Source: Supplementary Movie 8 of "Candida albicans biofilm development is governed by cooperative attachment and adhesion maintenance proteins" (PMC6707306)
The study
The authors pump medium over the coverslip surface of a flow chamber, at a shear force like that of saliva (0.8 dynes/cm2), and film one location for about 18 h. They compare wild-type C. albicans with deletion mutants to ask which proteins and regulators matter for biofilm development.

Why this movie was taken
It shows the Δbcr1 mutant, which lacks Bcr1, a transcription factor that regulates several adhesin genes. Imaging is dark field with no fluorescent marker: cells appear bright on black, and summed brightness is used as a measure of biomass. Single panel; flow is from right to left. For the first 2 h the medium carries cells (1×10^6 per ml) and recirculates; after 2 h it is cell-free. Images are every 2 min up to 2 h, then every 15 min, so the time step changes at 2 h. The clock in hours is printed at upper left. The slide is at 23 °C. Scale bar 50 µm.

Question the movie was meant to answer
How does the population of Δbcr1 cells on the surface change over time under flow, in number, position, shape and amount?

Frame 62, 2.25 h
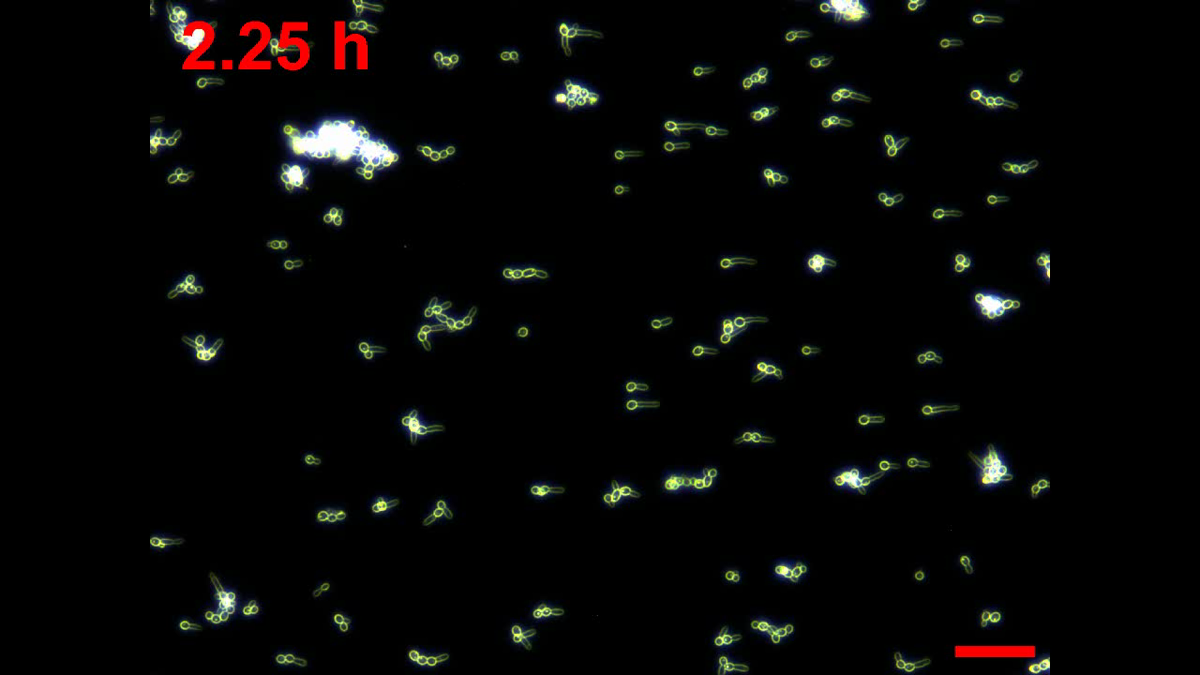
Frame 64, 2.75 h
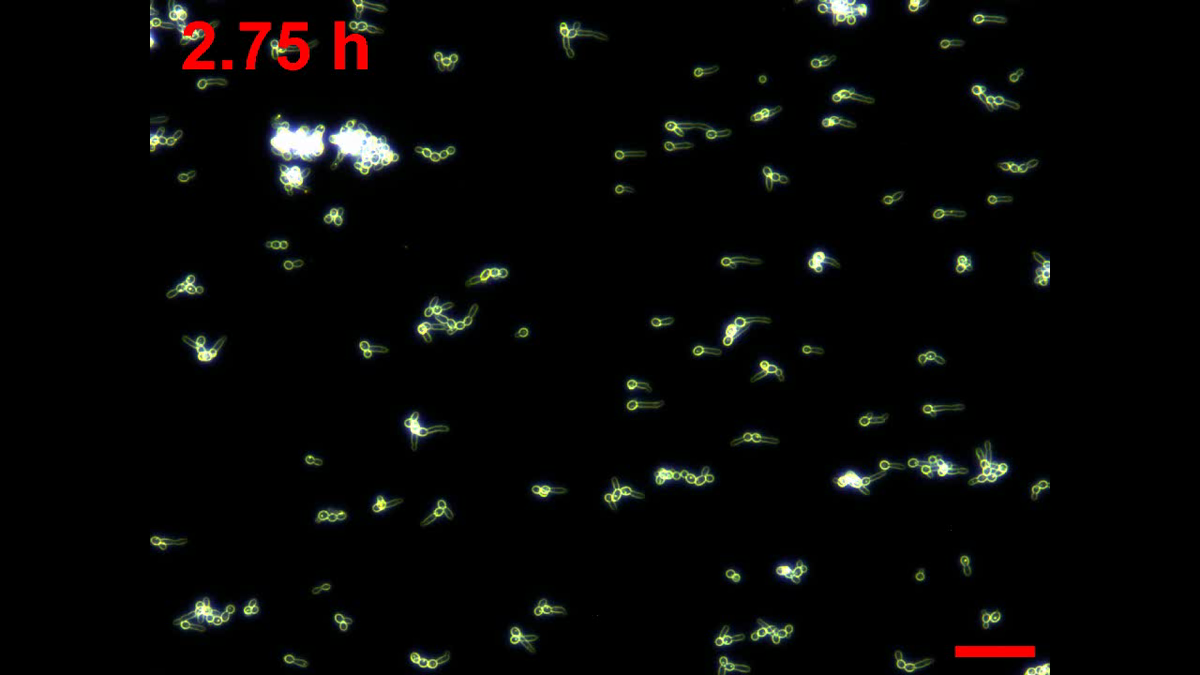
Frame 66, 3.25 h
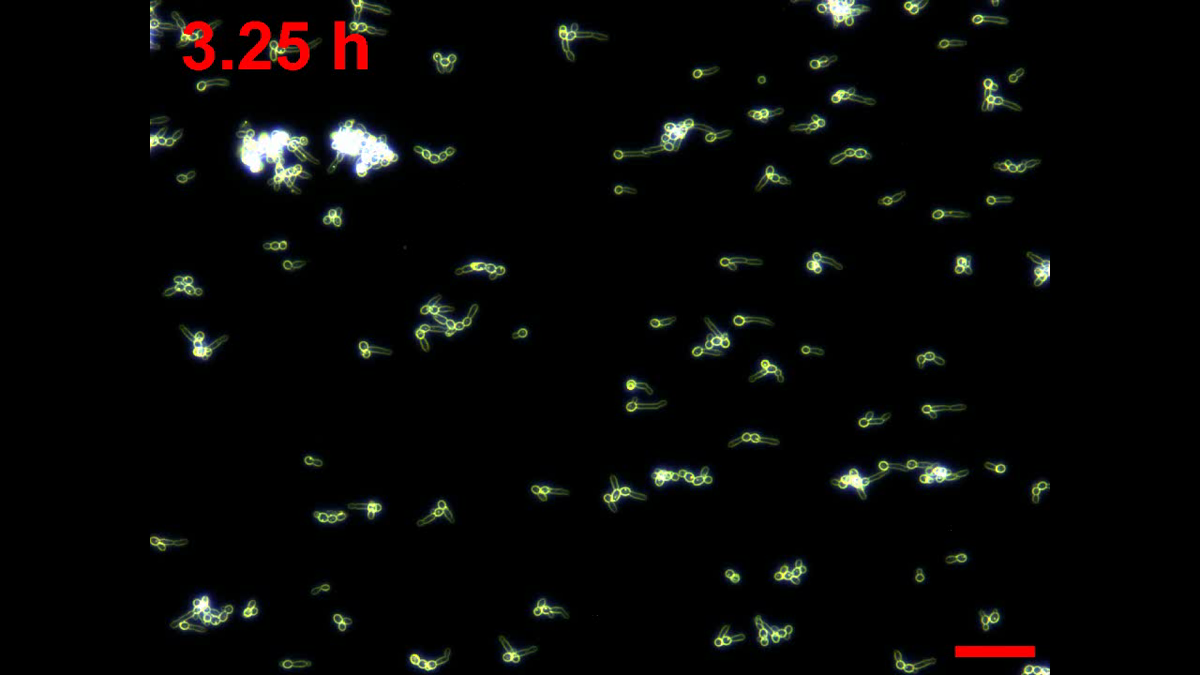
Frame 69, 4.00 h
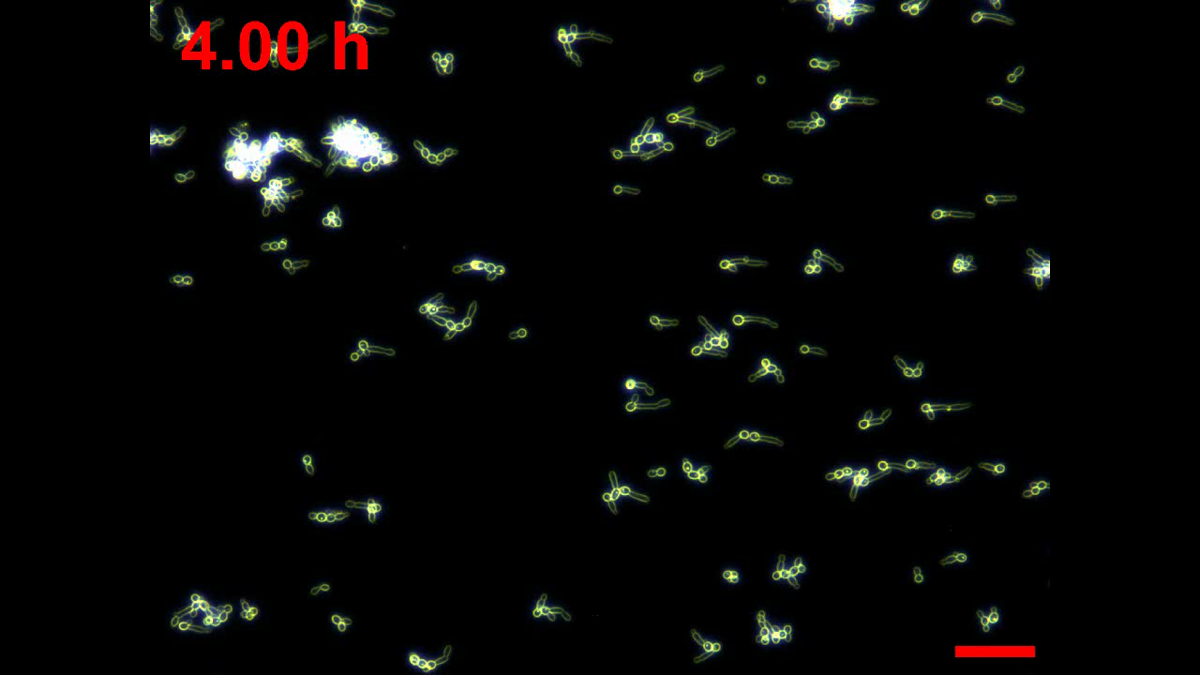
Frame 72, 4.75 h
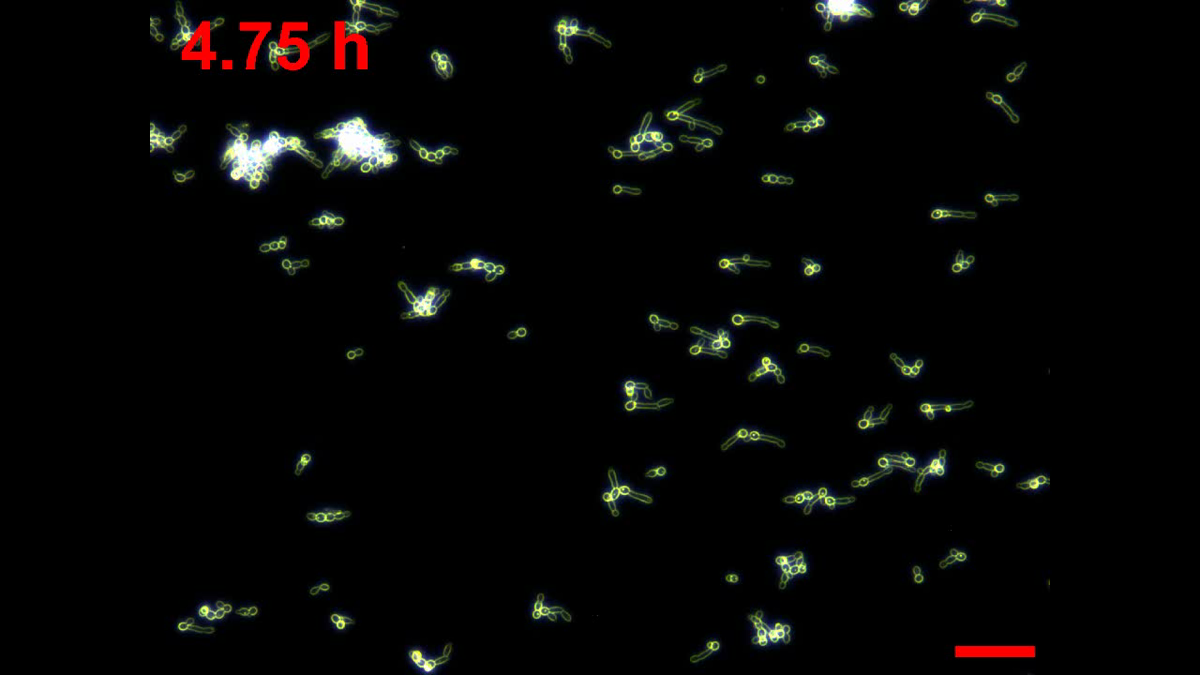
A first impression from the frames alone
Group loss runs at a nearly constant hazard for about 15 h, as if anchorage neither matures nor sorts. The noted counts (low 90s at 2.25 h, about 85 at 3.25, 45 at 7.50, 32 at 9.50, 23 at 11.25, 13 at 15.00, nine at 17.75 h) average about 0.15 per hour, a half-life near 4.5 h, with short-term scatter. Inference: strengthening bonds or a firmly held subpopulation should make the hazard fall, and drag from growth should make it rise. A roughly flat hazard means these cancel, or that each group hangs on a few contacts that fail at random.

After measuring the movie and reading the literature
Mutant yeast clumps wash off singly, large first
In the single movie of the Δbcr1 mutant, clumps of yeast leave the surface one at a time at roughly 14% per hour for 15 hours, with no trend that this small sample can detect, and larger clumps leave about twice as often as smaller ones.

The tests that would settle the inference cannot be run: there is one Δbcr1 movie, no flow record and no complemented strain. The survival test that can be run does not exclude moderate maturing or sorting.

What is seen. After the inflow becomes cell-free, counts fall from 91 groups at 2.25 h to 9 at 17.75 h, as the reader noted. Of interior groups, 68 are lost in 478.5 group-hours, 0.142 per hour. No trend with time or age is detected, and equality across four windows is not rejected (p = 0.17). The estimates do form a hump, 0.117, 0.186, 0.171, 0.084, the last on 6 losses. Losses are independent: 0 of 62 intervals is a pulse, at four segmentations. Drift is absent, and the before/after gallery shows groups that are gone.

What follows. A roughly flat rate is not uniform anchorage. Lost groups are larger than those at risk beside them (p = 0.0007-0.007); groups of 450 px or more leave at 0.193/h, smaller ones at 0.087/h. A regression that included cropped edge groups showed no such effect. Groups double in median area without the pooled rate rising, which is compatible with drag offset by selection or strengthening, but force and contacts were not measured. The data would notice a half-firm population held three times better only one time in five. Late hints of strengthening exist: less area vacated and survivors moving less than earlier; the survivors were not stiller at first.

Other movies. In 0 of 5 does loss look independent. In Δefg1, 191 of 212 losses fall in 5 intervals, and the field clears between 7.25 and 7.50 h. Outside pulses the five lose 0.005-0.057/h against 0.142/h. The pulses could be bubbles or pump events, so this may reflect a smoother run rather than the mutation. The size effect is reversed in WT, Δywp1 and Δals1/3, but after excluding pulses and newly seen groups only Δals1/3 (12 losses) keeps it.

What is known. The source plots biomass-normalised Δbcr1 detachment and tabulates 0.41/h early and 0.21/h late, a falling rate that goes against constancy at the biomass level. Biomass includes cells shed from groups that persist, so the two can differ; I did not test that. The same lab had reported relatively constant normalised detachment, read as a per-cell probability. This is a per-group case of that known result; the independence and the size dependence are what I did not find reported.

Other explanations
1. Memoryless anchorage, no maturing or sorting (reader's reading), about 20%. For: time, age, position and prior movement give no effect. Against: risk differs with size. The null is also weak: a half-firm population held 2, 3 or 5 times better would be detected in 7, 21 or 71% of simulations; Weibull shape 0.8 or 1.25 in about 35%, 0.6 or 1.5 in about 90%. Moderate maturing or sorting is not excluded.

2. Firm survivors or late strengthening, about 20%. For: lowest hazard after 12.25 h (6 losses); vacated area 0.46/h at 8-11 h, 0.14/h at 14-18 h; survivors moved > 2 px in 15% of steps early, 4% late. Against: equality not rejected (p = 0.17); the 14 long survivors were no stiller early than 74 others (0.149 vs 0.138).

3. Flow disturbances cause the losses: not in this movie (0 pulses of 62 intervals), though 191 of 212 Δefg1 losses fall in 5 intervals.

4. Counting or drift artefact: rejected.

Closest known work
Nearest opened: PMC5715965 (same lab and assay; keyword passages). States that normalised detachment 'remains relatively constant for the first 18 h' and reads it as the probability for any individual cell to detach. Same: constant per-unit loss under this shear. Differs: biomass by image subtraction, WT and Δhog1 in growing films. Left as new: per-group survival in Δbcr1, its independence, and greater loss of larger groups.
PMC6707306 (source, opened): Δbcr1 biomass detachment 0.41 then 0.21/h.
Not opened, openings only: PMC2647545 (abrupt loss of a whole early biofilm), PMC5491521 (bacteria held by many reversible tethers), PMC11263347 (heterogeneous E. coli growth and adhesion under flow).
Five searches listed no per-group survival study of Candida; weak evidence of absence.

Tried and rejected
No effect on loss found for age since landing, position or previous movement. Attachment-phase hazard 0.086/h on 7 losses. Drift, repeated frames, pulses in this movie: rejected. Survivors stiller from the start: no. Some standard errors of the a check regressions are implausibly small, so size claims rest on the permutation tests. My earlier fixed cut for pulses (>= 10% lost) is unfair when few groups remain; replaced by a binomial rule. Folder other6 appeared in a check without my opening it; not used. Not run: replicate Δbcr1 movies, a complemented strain, a flow record, cell-level tracking inside bright clusters; none is possible with these files.

